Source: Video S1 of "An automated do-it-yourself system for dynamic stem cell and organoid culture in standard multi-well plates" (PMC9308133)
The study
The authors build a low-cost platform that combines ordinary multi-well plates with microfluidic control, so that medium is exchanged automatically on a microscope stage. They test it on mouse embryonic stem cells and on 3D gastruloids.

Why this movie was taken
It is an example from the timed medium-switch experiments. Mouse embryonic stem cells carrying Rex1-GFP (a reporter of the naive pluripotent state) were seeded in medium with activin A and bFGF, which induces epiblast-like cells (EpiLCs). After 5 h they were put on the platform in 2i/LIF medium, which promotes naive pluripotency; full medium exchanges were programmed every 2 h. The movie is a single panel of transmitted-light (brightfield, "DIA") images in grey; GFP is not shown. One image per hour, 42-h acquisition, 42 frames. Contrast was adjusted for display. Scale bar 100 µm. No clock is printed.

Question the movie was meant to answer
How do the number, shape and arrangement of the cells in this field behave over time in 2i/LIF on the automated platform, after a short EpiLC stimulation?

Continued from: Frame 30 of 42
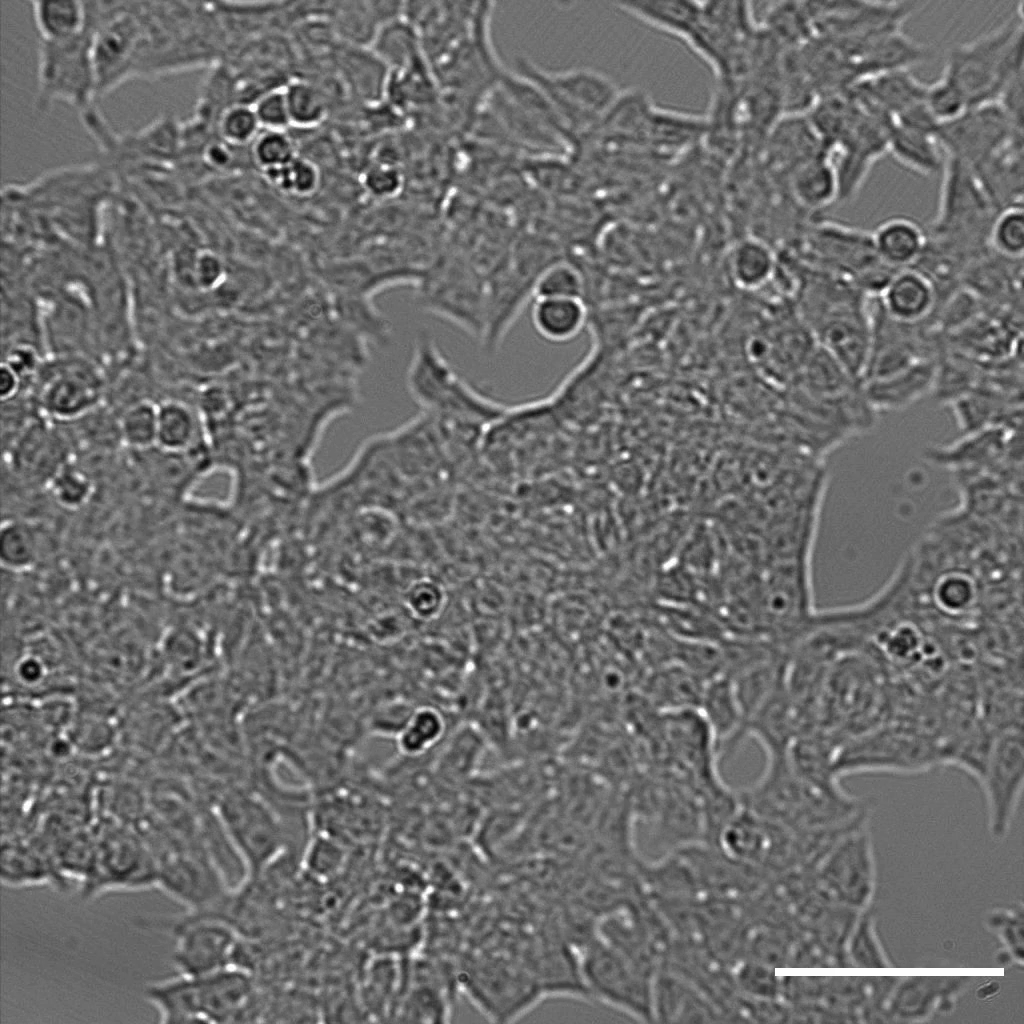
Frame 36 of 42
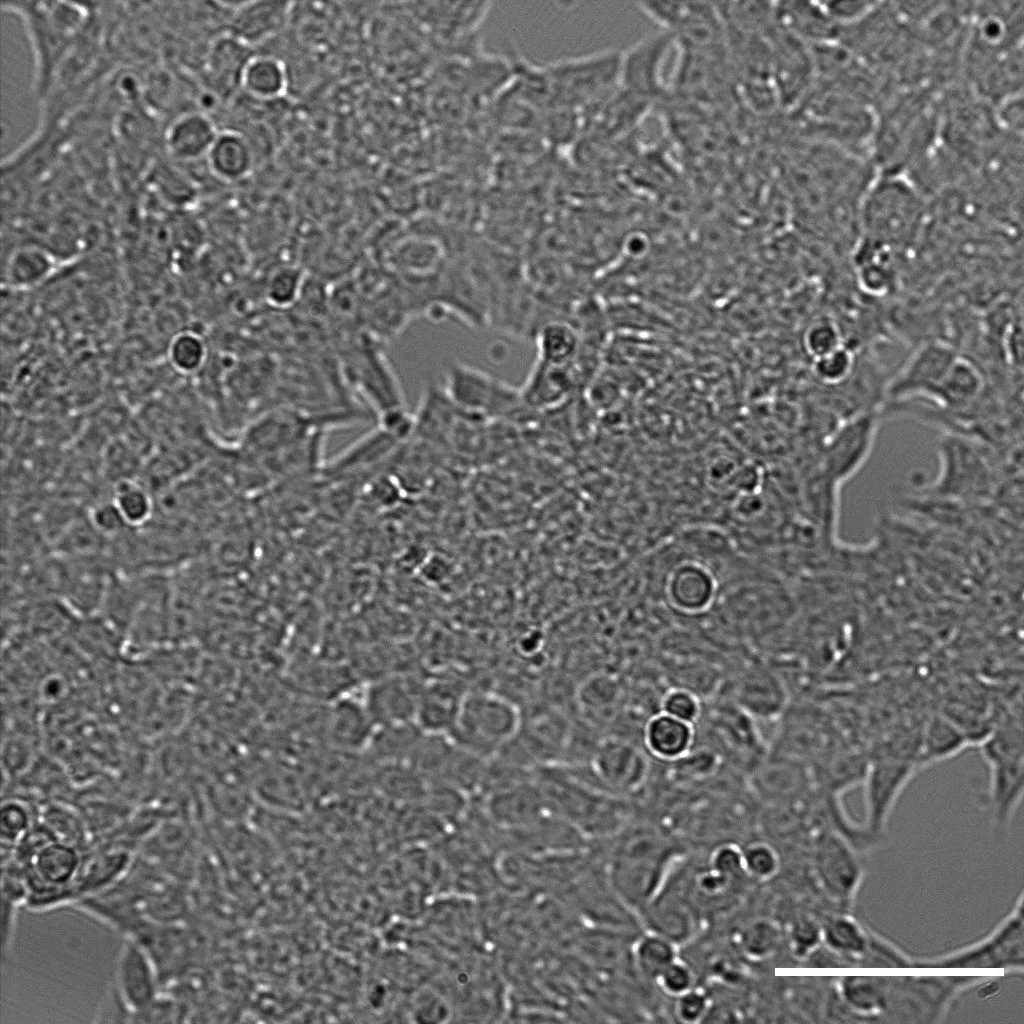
The cells are completing a nearly continuous sheet, bare ground falling to roughly 5%, but gap closure is reversible because each margin balances crawling against tension. At the left-centre gap, the cell that had almost split the opening draws back by frames 33 to 34, and the gap first grows a little. It then shrinks to about a third of its frame 33 area, and between frames 35 and 36 slender cells span it, cutting off a small triangular pocket. A trio of round cells sat on that rim an hour earlier, so respreading after division may have supplied the bridge, though hourly frames cannot link them.

Elsewhere the upper-right opening fills, and the upper-left one closes except for a piece at the edge of the field; the opening at the top only narrows. The right-hand gap shrinks to about a third of its area as cells advance from below and the right, so crowding now outweighs its marginal tension. The lower-right gap remains large but gains a cellular lower border.

Along the lower-left gap the margin is thick and refractile, and around frames 32 to 34 it carries a compact clump with a traceable outline. This is the nearest thing to local mounding here, but it does not grow into a dome. Round pairs still come and go, consistent with division. Small dark spheres near the upper left suggest apoptosis; they are mostly gone by frame 36, perhaps engulfed, dispersed or washed away.

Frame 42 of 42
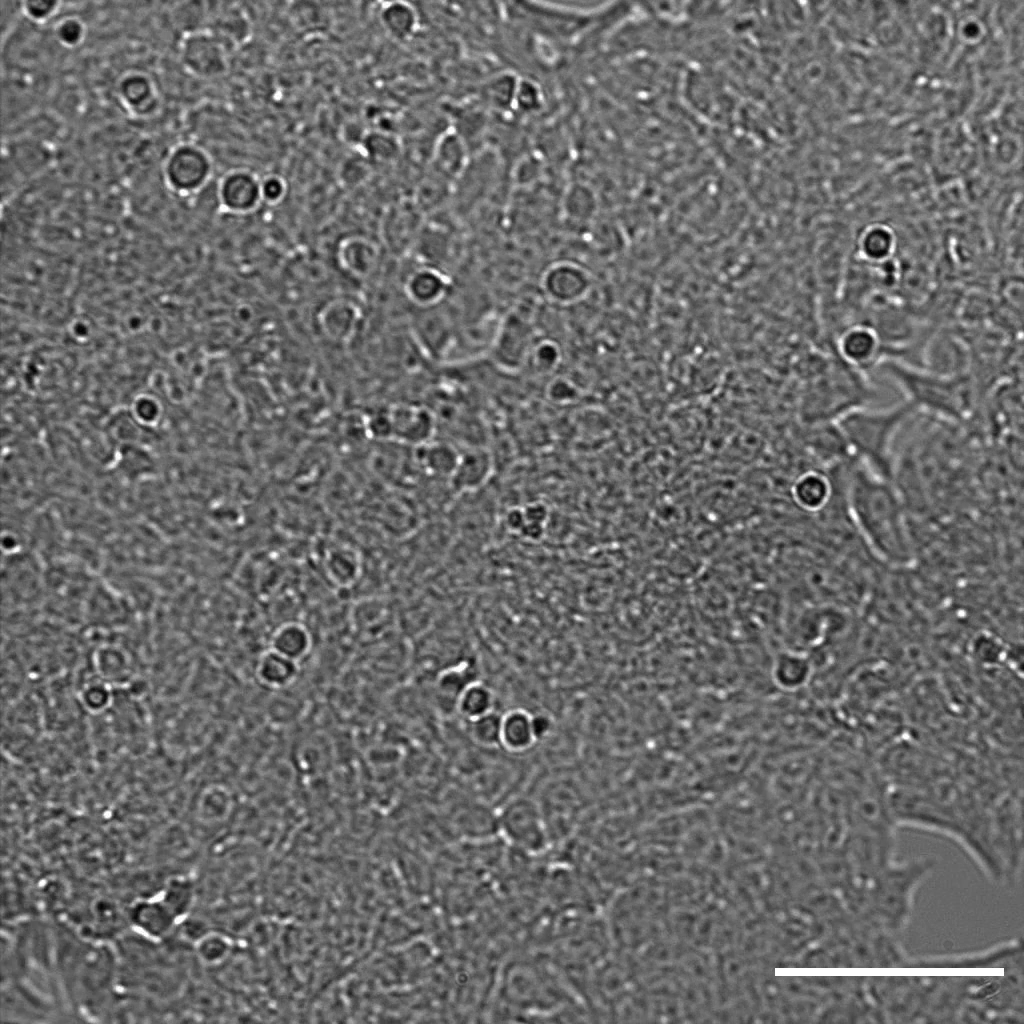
The cells are finishing a nearly confluent layer, with crawling and crowding now prevailing over tension at most margins. The left-centre gap closes steadily: its triangular pocket seals within two hours, and the main opening shrinks to a curved seam by frame 42. The right-hand gap first reopens, nearly doubling in area between frames 37 and 38 with round cells along its rim. An hour later flat cells occupy its middle, and thin, pointed cells then leave only a small pocket. Cells that let go as they rounded may have released the margin, and their respreading may then have filled it, but migration from the sides would look similar.

The last upper-left opening and the lower-left gap fill, the opening at the top shrinks to a sliver, and the lower-right gap loses about half its area but stays open.

Round cells and pairs keep turning over, so crowding has not visibly stopped division; dark fragments suggest modest continuing death. Over the whole movie the cells expand without stable domes. In other work, round cells kept more Nanog and less Otx2 than spread ones during exit from naive pluripotency (PMC7875115), so residual priming is a reasonable suspicion; substrate adhesion or density could also explain the flatness, and without GFP it cannot reveal whether Rex1 is on.

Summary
The mouse ES cells turn a scattered population into a nearly continuous flat sheet by spreading, joining, dividing and migrating, while tension keeps reopening weak places. In frame 1 many are round or blebbing; most blebbing is gone by frame 2, and by frames 3–4 (2–3 h after the first image) most cells have flattened and linked up, probably through integrin and cadherin adhesion. By frame 6 they form a branching network, which broadens into sheets by frame 12 without covering much more ground. A multicellular bridge snaps between frames 10 and 11, an arch detaches between 13 and 14, and the link to the lower sheet breaks between 15 and 16. Sheets fuse by frame 24, and the largest remaining gaps narrow or briefly reopen between frames 30 and 38. By frame 42, 41 h after the first image, only small openings and one modest gap at lower right remain. Round pairs appear and flatten throughout, and metaphase- and anaphase-like bands appear in round cells (frames 27 and 23), so the cells are very probably dividing; dark fragments suggest modest continuing death. In 2i/LIF, MEK and GSK3 inhibition plus LIF-STAT3 signalling should support naive identity, but the cells never build stable domed colonies, and their molecular state is not visible here.

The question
The movie answers this partly. Bare ground falls from roughly 40% of the field (frame 1) to 30% (frames 6–12), 25% (frame 18), 18% (frame 24), 9% (frame 30) and a few per cent or less (frame 42). Early gains are mostly spreading; later ones, with frequent round pairs and increasing crowding, almost certainly reflect rising cell number, though indistinct borders prevent reliable counts. The cells change from round or blebbing to spindles and polygons (frame 4), then to a flat, granular layer (frames 30–42) with round cells and pairs among it. So the population survived and proliferated for the whole run on the platform. The movie cannot attribute this behaviour to 2i/LIF, the medium exchanges or the earlier priming, because there is no control, and without GFP it does not show whether the cells are naive.

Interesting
1. The cells stay flat in 2i/LIF; the only raised groups are a lower-left clump lasting about 7 h (frames 10–17), a briefer lower-right one and a thick lower-left margin (frames 32–34). In other work, spread cells carried less Nanog and more Otx2 than round ones during exit from the naive state (PMC7875115), yet cells kept out of 2i for 16 h still formed naive colonies at full efficiency (PMC5399622), so a 5 h pulse should be reversible. Residual priming, strong substrate adhesion or density could explain the flatness. I am confident of the flatness, but not of its cause. Imaging Rex1-GFP and staining OTX2, with unprimed controls on several coatings, would separate these.

2. Most blebbing disappears within about 1 h (frames 1–2), so it was mostly not a death signal. It may be recovery from handling, or the blebbing that precedes spreading when ES cells leave the naive state (PMC7875115). I am fairly confident at population level; individual fates are uncertain. Minute-scale imaging with a membrane-cortex marker and a caspase reporter, with and without priming, would test it.

3. Margins tear, retract and reopen (frames 10–16, 20–23 and 31–38), suggesting that actomyosin tension competes with crawling. Round cells sit at several of these places (frames 10, 16, 20 and 38), so loss of grip during mitotic rounding may trigger some openings; medium flow could too. I am moderately sure of the tension and less sure of the trigger. Laser cuts, myosin or ROCK inhibition, and faster imaging aligned to exchanges, with a no-exchange control, would distinguish these.

